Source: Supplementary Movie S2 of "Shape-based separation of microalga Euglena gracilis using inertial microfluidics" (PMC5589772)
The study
The authors pump a dilute suspension (about 100,000 cells/mL) of the single-celled microalga Euglena gracilis (strain Z, NIES-48) through a PDMS device and measure how cell shape, given as aspect ratio (length/width, about 1 to 7), relates to each cell's sideways position in the flow. The device has a straight channel (40 µm wide, 90 µm high, 4.2 cm long), then a gradually widening region, then five outlets, each ending in a serpentine flow resistor. Outlets 1 and 5 are nearest the side walls; outlet 3 is central.

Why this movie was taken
It shows the outlet region. Printed labels mark outlet 1 (O1) and outlet 2 (O2); Q=300 µL/min is the flow rate (Reynolds number 77). It is a single-panel, greyscale high-speed view on an inverted microscope, exposure 1 µs. The method is label-free, with cultured cells of mixed shapes and sizes. Frame rate, playback speed and a scale bar for this movie are not given.

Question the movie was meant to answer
What shapes are the cells that reach this region, and which outlet, if either, does each one enter?

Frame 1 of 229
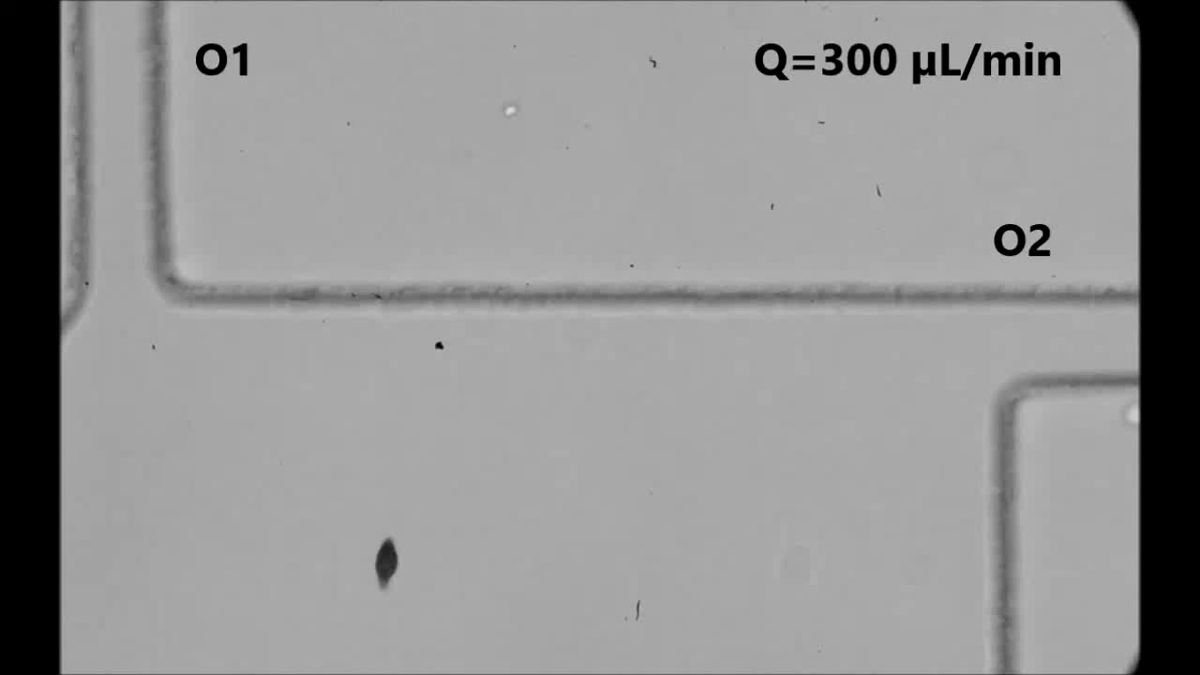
The system is a suspension of Euglena gracilis, a unicellular alga whose outline is set by its pellicle: interlocking protein strips under the plasma membrane, backed by microtubules. Work elsewhere shows that these strips can slide, letting a cell range from a rounded body to a slender spindle, and that shape also varies with growth, division and culture condition. Here that variety is the experimental variable. At this flow rate, the mean speed in the straight channel works out at over 1 m/s, roughly ten thousand times typical Euglena swimming, so the flagellum can hardly steer and the cell behaves as a nearly passive particle. Inertial lift pushes such particles toward preferred sideways positions, and an elongated body also rotates in shear, so its length probably affects how close to the wall it can settle. The widening region spreads these positions apart, and the outlets read them out.

Now one cell has reached the open region ahead of the outlets and has entered neither O1 nor O2. It is a plump spindle tapering at both ends, about twice as long as wide, so moderately elongated for this culture. Its dense body, presumably chloroplasts and paramylon grains, gives the unlabelled contrast. Its long axis lies nearly parallel to the O1 channel; one frame cannot show its path or whether it is rotating.

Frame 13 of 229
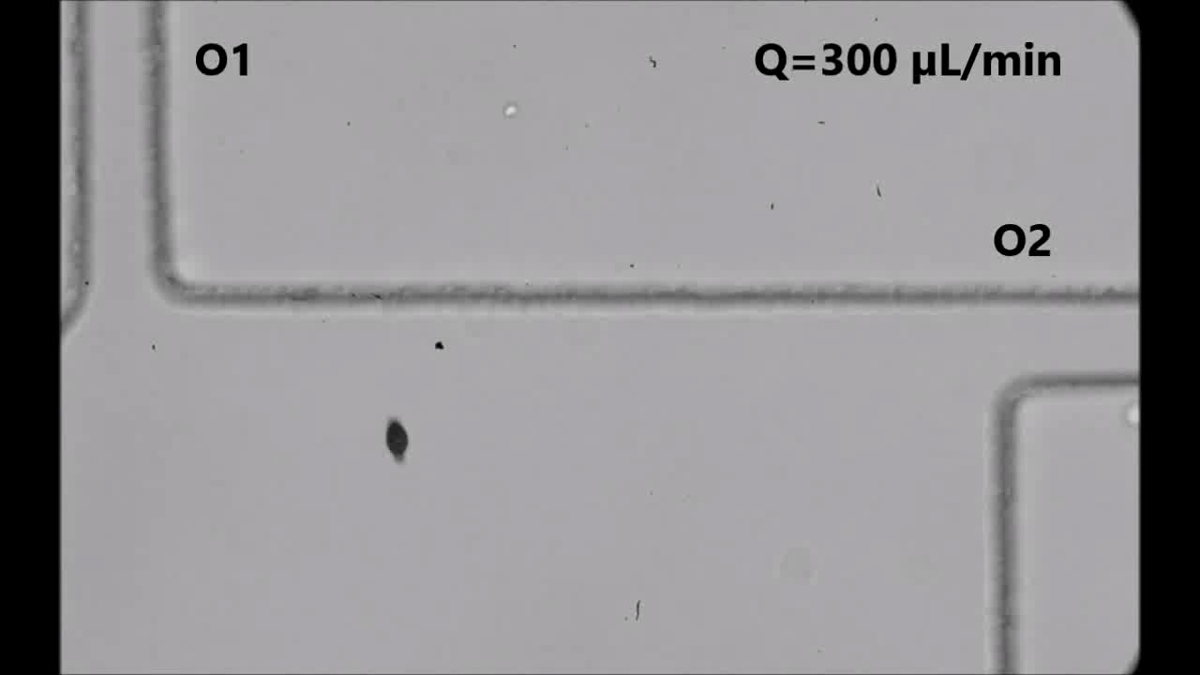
The cell is being carried toward the wall that separates O1 from O2, and the flow is slowing it. It advances about two and a half body lengths, its steps shrinking by roughly a third, and its slight drift toward the O2 side dies away. Fluid must slow and divide ahead of that wall, so the braking probably belongs to the flow, not the flagellum. The cell has still not entered either outlet.

The cell also rotates steadily: its leading end swings about 16°, from leaning slightly toward O2 to leaning slightly toward O1. Its path bends the same way, and the axis stays about 5° on the O1 side of it. Velocity differences across an elongated body would produce this turn; active steering is unlikely at this speed. Its outline becomes about a tenth shorter without growing wider, and remains about twice as long as wide. A tilt out of the viewing plane is the likelier cause, since pellicle sliding is probably too slow for this transit and should widen the cell as it shortens.

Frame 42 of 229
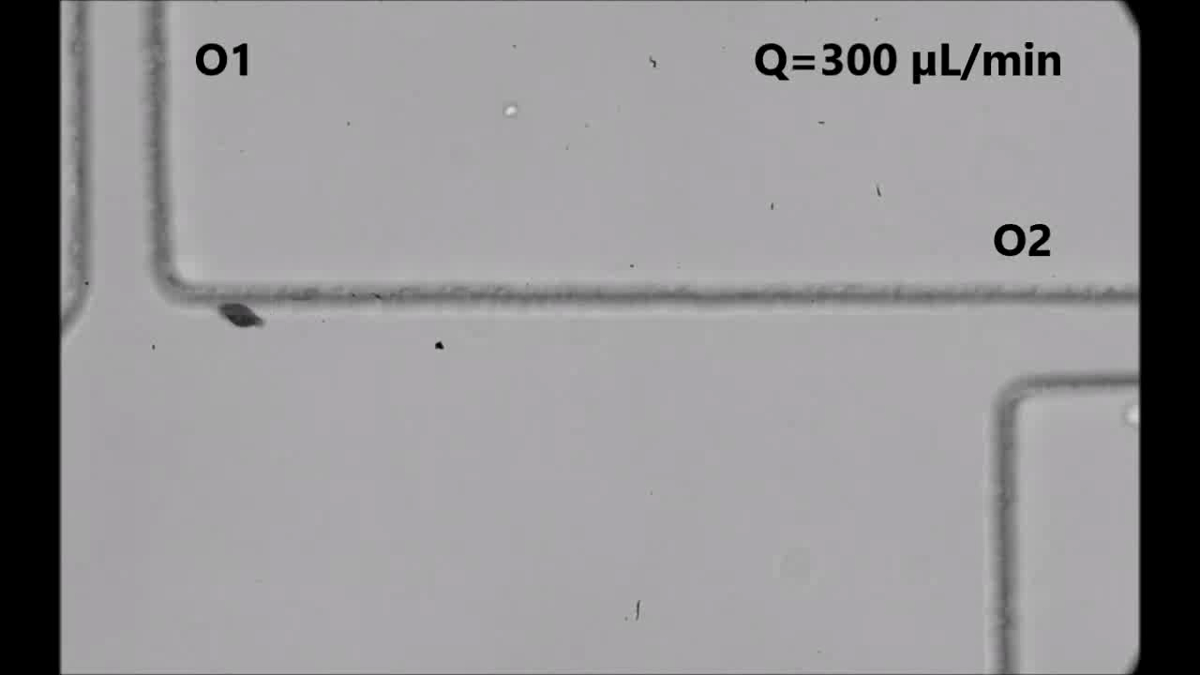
The flow is now turning the cell toward O1. It slows as it nears the dividing wall, reaches its slowest point a little before the middle of the interval, at under half its starting speed, then speeds up sideways along the wall, its last steps more than twice as long as the slowest ones. This fits a near-stagnation zone where fluid parts between the two outlets: the cell approaches on the O1 side of that split and is drawn out with its stream. It is still nearly two body lengths short of O1; its leading tip overlaps the wall edge in projection, so contact is uncertain.

The cell's long axis swings with its path, from nearly perpendicular to the wall to about 20° from it, as stretching flow would align an elongated body. The outline shortens further at the slowest point and then regains its length, ending at just over twice its width, while the width hardly changes. That supports the earlier reading of tilt over pellicle sliding, though slight flow-driven stretching remains possible. Its narrower tip trails, perhaps the tapered posterior.

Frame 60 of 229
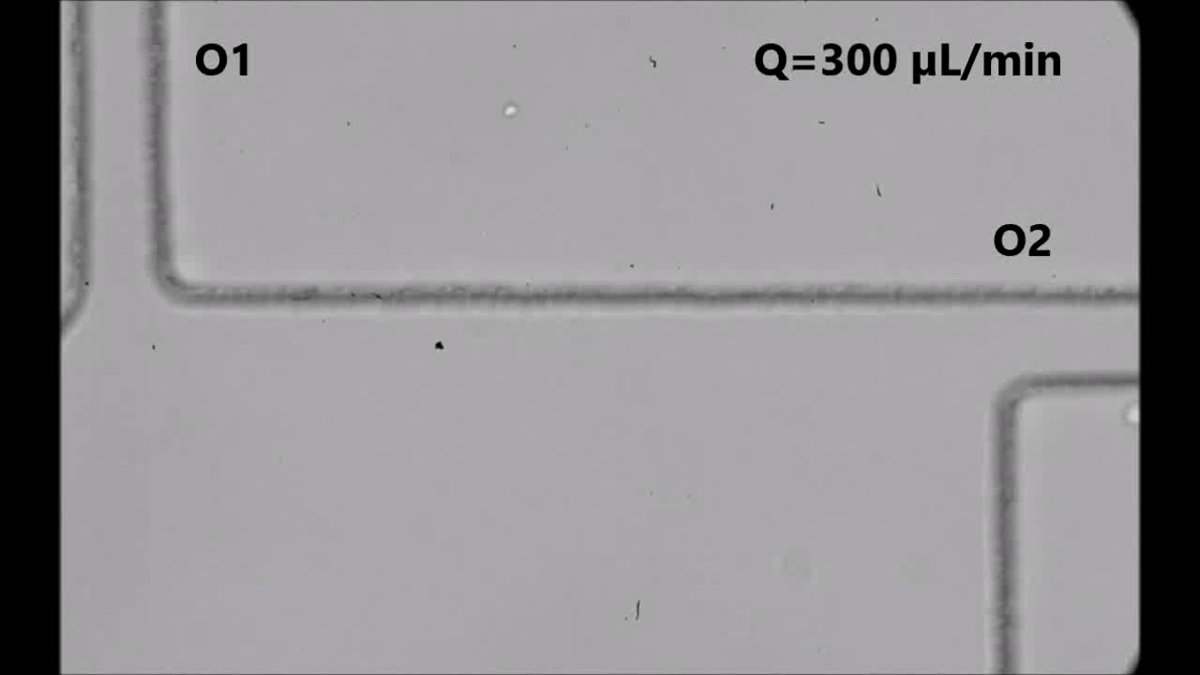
The stream feeding O1 captures the cell, so this moderately elongated *Euglena* is sorted into the outlet nearest the side wall. The cell rounds the corner and accelerates about fivefold, from a quarter of a body length per frame to about one and a third, and then leaves the view. Fluid converging from the open region into the narrow channel would cause that speed-up. Inside O1 the cell hugs the dividing wall, as expected if it came from near the split between the two outlet streams, where a small sideways shift could have sent it into O2.

The cell does not simply align with the channel; it appears to tumble end over end within about three frames. Its narrower tip trails as it rounds the corner, swings out toward mid-channel, and then leads. The turn has the sense expected where fluid beside the wall lags that in mid-channel, so strong wall shear is the probable cause. In mid-turn its outline shortens to roughly one and a half times its width, then lengthens again, which suggests tilt, though the wall's shadow hides part of the body.

No other cell follows yet. At this dilution and flow, about 500 cells per second should cross the whole device, so gaps of milliseconds are expected.

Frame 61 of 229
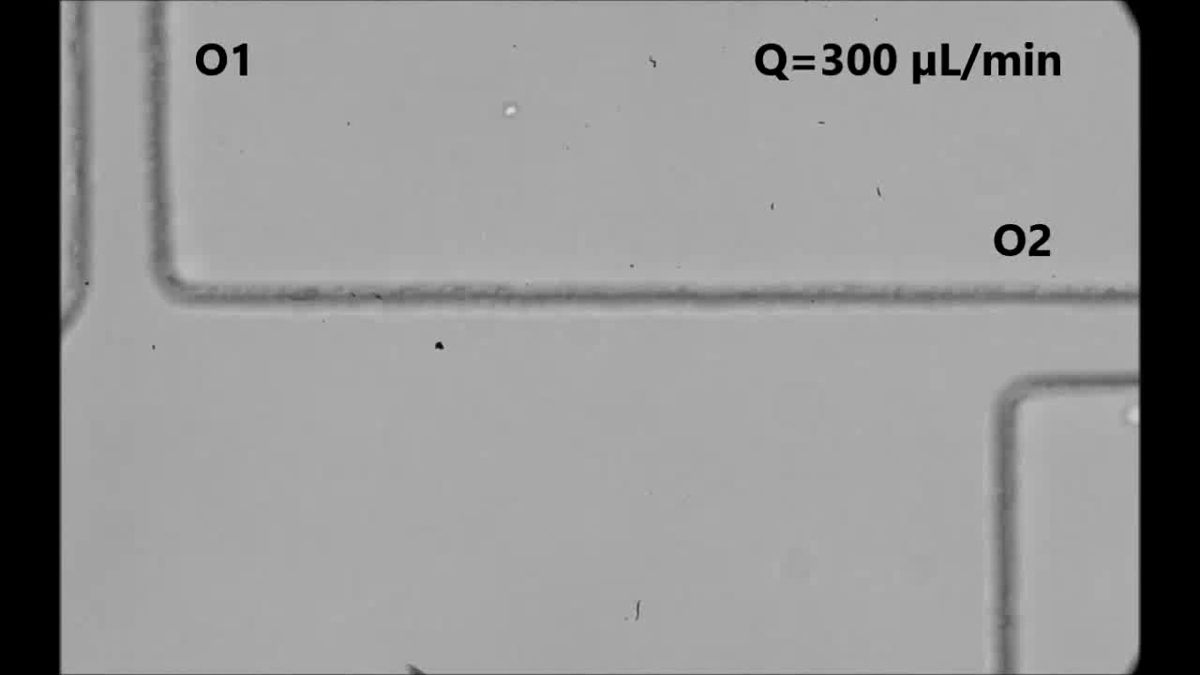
A second *Euglena* is probably now arriving from the widening region: a narrow, dark, tapered tip has just entered the upstream edge of the view, where there was nothing one frame earlier. The tip leans toward the O1 side. Its sharp taper suggests a spindle-shaped cell rather than a rounded one, but most of the body is still out of view, so its aspect ratio and its outlet cannot yet be judged. The lean alone does not predict O1, because the first cell's axis swung freely as shear turned it, while the stream it occupied set its path.

The frame rate is not given and the footage may be edited, so the empty stretch between the two cells cannot be turned into a true spacing in the flow.

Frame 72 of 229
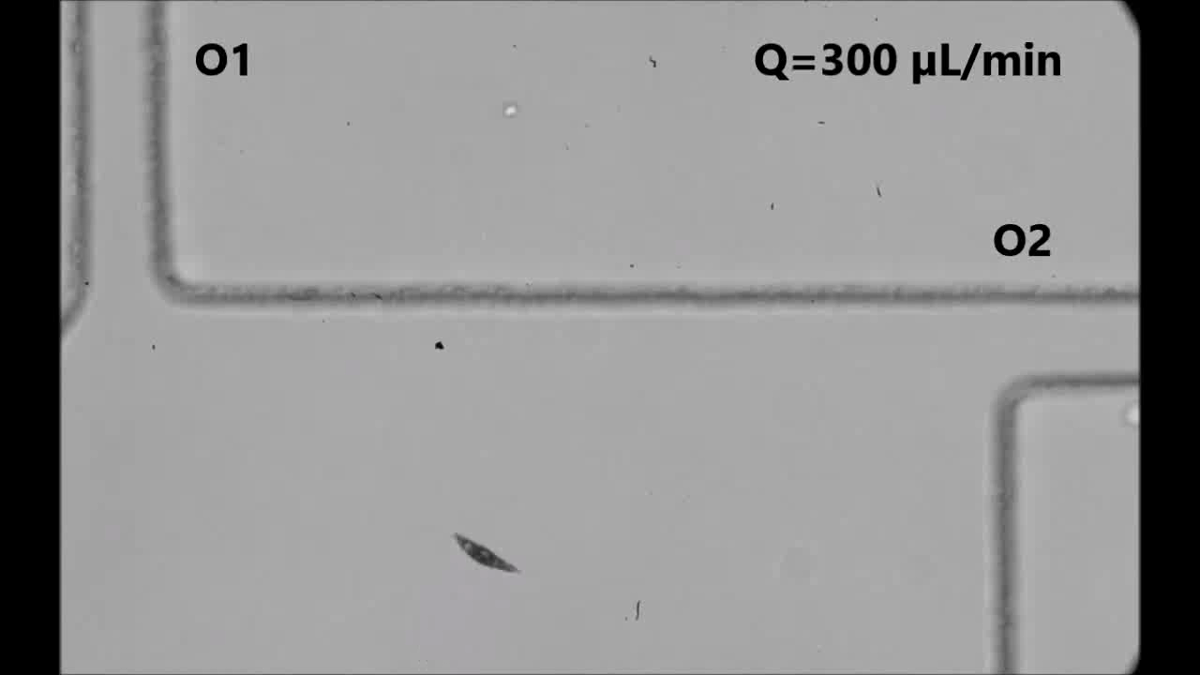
The second arrival is now confirmed as a *Euglena*, and a more slender one than the first: a spindle drawn out to points at both ends, roughly four times as long as wide. Bright specks in its dense body may be paramylon grains. The stream carries it nearly two body lengths toward the dividing wall at an almost steady pace, with a sustained drift toward the O2 side. It has entered neither outlet, and the drift does not settle the matter, since the first cell's similar drift faded before it went into O1.

The cell travels almost broadside, its leading tip toward O1, so the flow, not swimming along its axis, is moving it. Once fully in view, its axis turns only about 7° closer to parallel with the wall. Weak shear, or stretching as the fluid begins to part, could cause this slow turn. Its length hardly changes, so there is no sign of pellicle-driven reshaping or of much change in tilt.

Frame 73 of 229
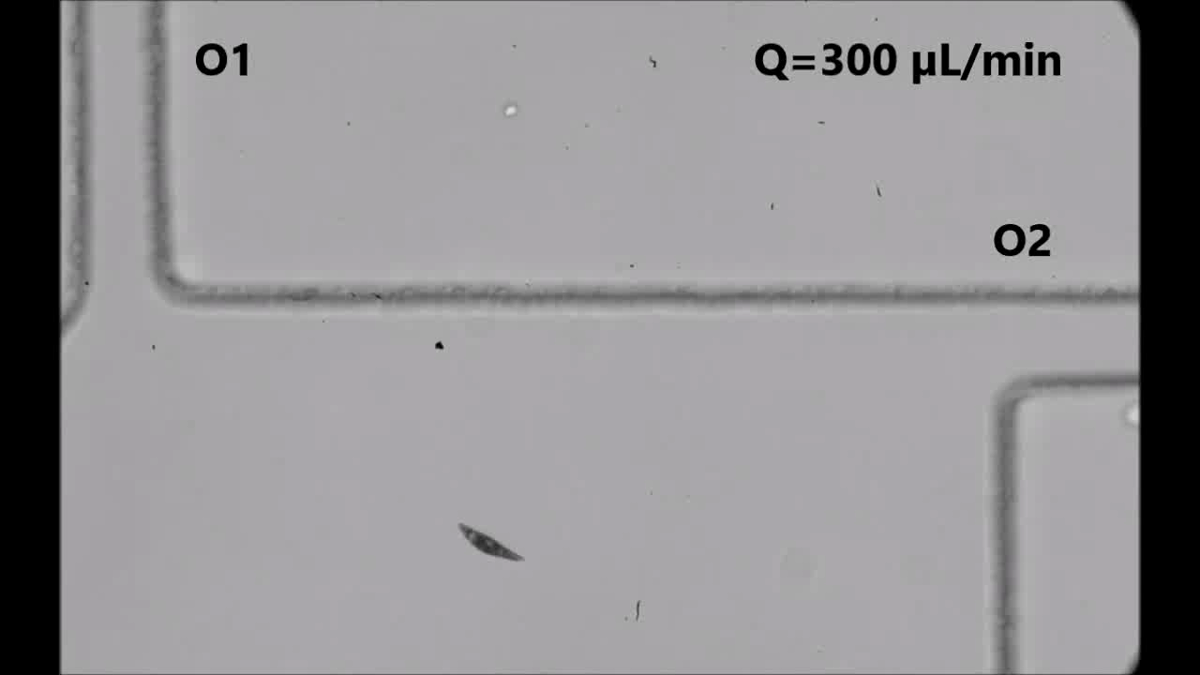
The flow carries the slender *Euglena* on without visibly changing its shape or behaviour. In this single frame it advances about one-sixth of a body length toward the dividing wall, close to its average pace since it came into view, and keeps its slight drift toward the O2 side. Strong braking near the split has therefore not yet begun for this cell, and its outlet remains undecided.

The cell's long axis stays about 30° from the wall and nearly broadside to its path, turning only a degree or two closer to parallel, which continues its earlier slow rotation. The outline is still a tapered spindle about four times as long as wide, so neither pellicle-driven reshaping nor a fresh tilt is evident. This is what a passively carried body would do in fluid with weak local gradients.

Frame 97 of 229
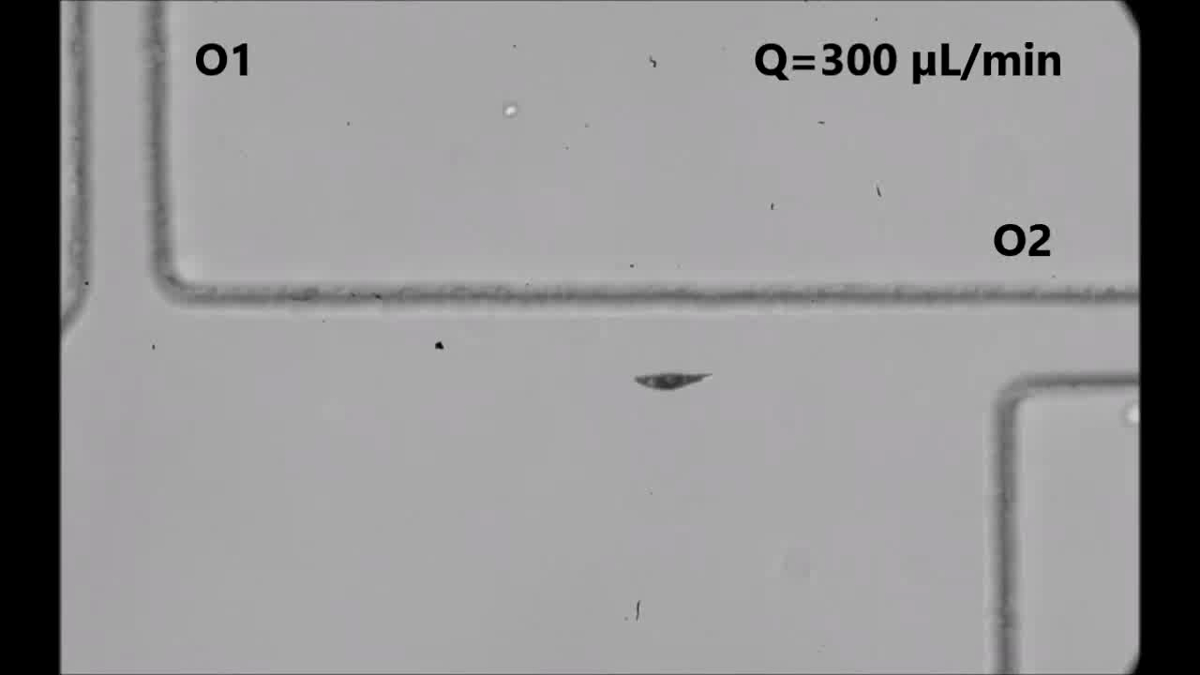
The parting flow draws the slender *Euglena* to the O2 side of the split, though it has not yet entered. Its steps toward the wall shrink by more than half while its sideways steps nearly triple, so its overall speed dips by only about a fifth before rising. The first cell lost more than half its speed, so this one probably rides a stream farther from the stagnation zone. Its axis swings about 30°, just through parallel with the wall, and converges on its curving path, as stretching flow would align a long body. It stays roughly four times as long as wide, showing no clear pellicle-driven reshaping.

A third *Euglena*, a blunter rod a little over four times as long as wide, enters farther toward the O2 side and overtakes it at two to three times its speed, and faster still as it nears the outlet. Its axis turns into its path, it passes into the O2 mouth clear of both walls, and it is carried down the channel within two frames. Both elongated cells thus follow streams farther from the side wall than the plumper first cell, but three cells cannot establish a rule.

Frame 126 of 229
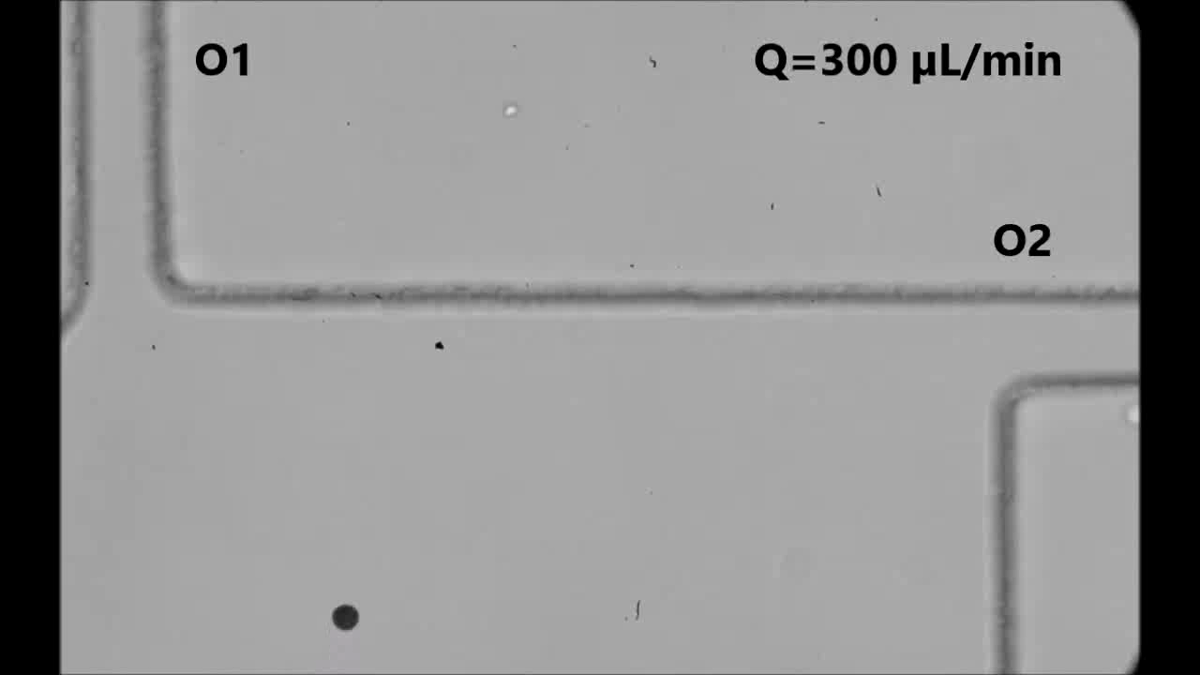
The stream feeding O2 captures the slender *Euglena*, settling its outlet. The cell accelerates along the dividing wall, its step per frame rising nearly fivefold to almost one body length as fluid converges on the narrow mouth, then enters on the wall side and is carried out of view. Its sharp tip leads, tilted slightly toward the wall, and its body stays about four times as long as wide. The flow therefore turned and carried the cell without visibly reshaping it.

A very different cell has now arrived upstream: a dark, smooth, almost perfect sphere with an aspect ratio near 1. It is probably a rounded *Euglena*. Its volume is roughly that of the slender cell, as expected if the pellicle strips had let the same contents round up. A spindle seen end-on is less likely because the disc is clearly wider than the slender cell, though its straight path so far cannot exclude it. Its outlet is undecided.

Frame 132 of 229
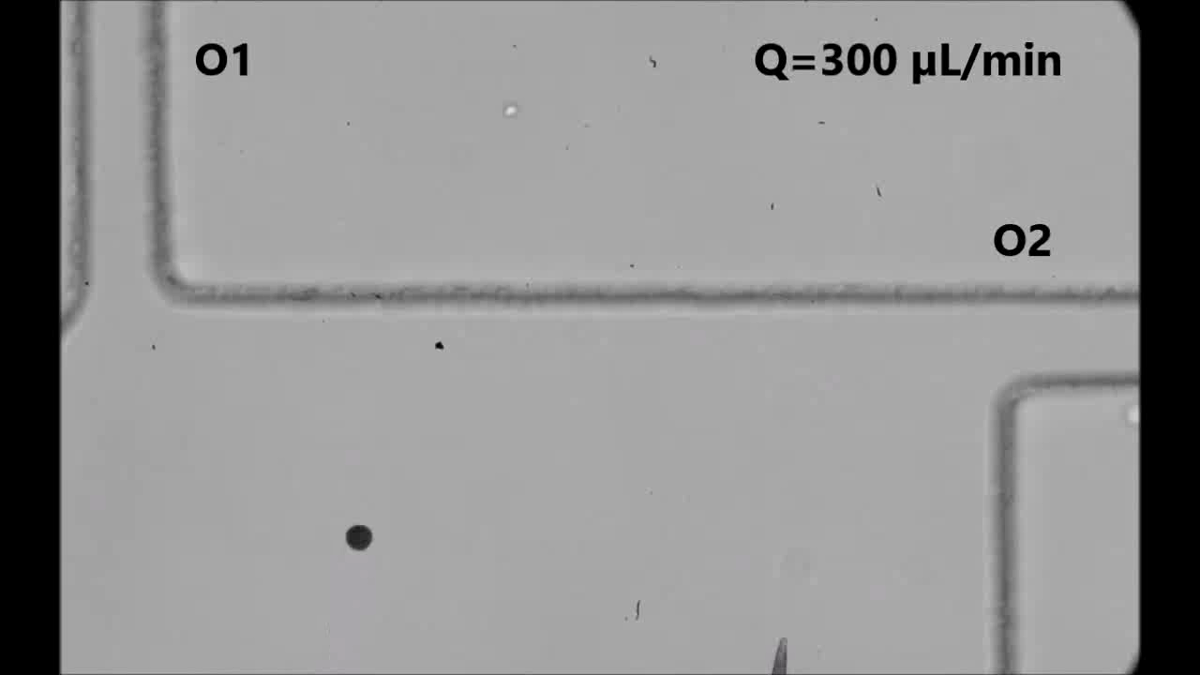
The stream carries the rounded cell about three diameters toward the dividing wall at a nearly constant pace, with only a slight drift toward the O2 side, so it has not yet met strong braking near the split and its outlet remains open. Its outline stays circular throughout. That modestly favours a true sphere over a spindle seen end-on, which shear would probably have begun to tip into profile, though the earlier slender cell turned slowly in similar fluid. A sphere may also be spinning, but without surface marks this would not show.

Another cell, probably an elongated *Euglena*, is arriving well to the O2 side of the sphere. Only its sharply tapered tip is visible, leaning slightly toward O2 and roughly along its path, so its aspect ratio cannot yet be measured. It moves slightly faster than the sphere and drifts more toward O2, consistent with a stream farther from the side wall. The background is continuous here, so these two cells probably are true neighbours in the flow.

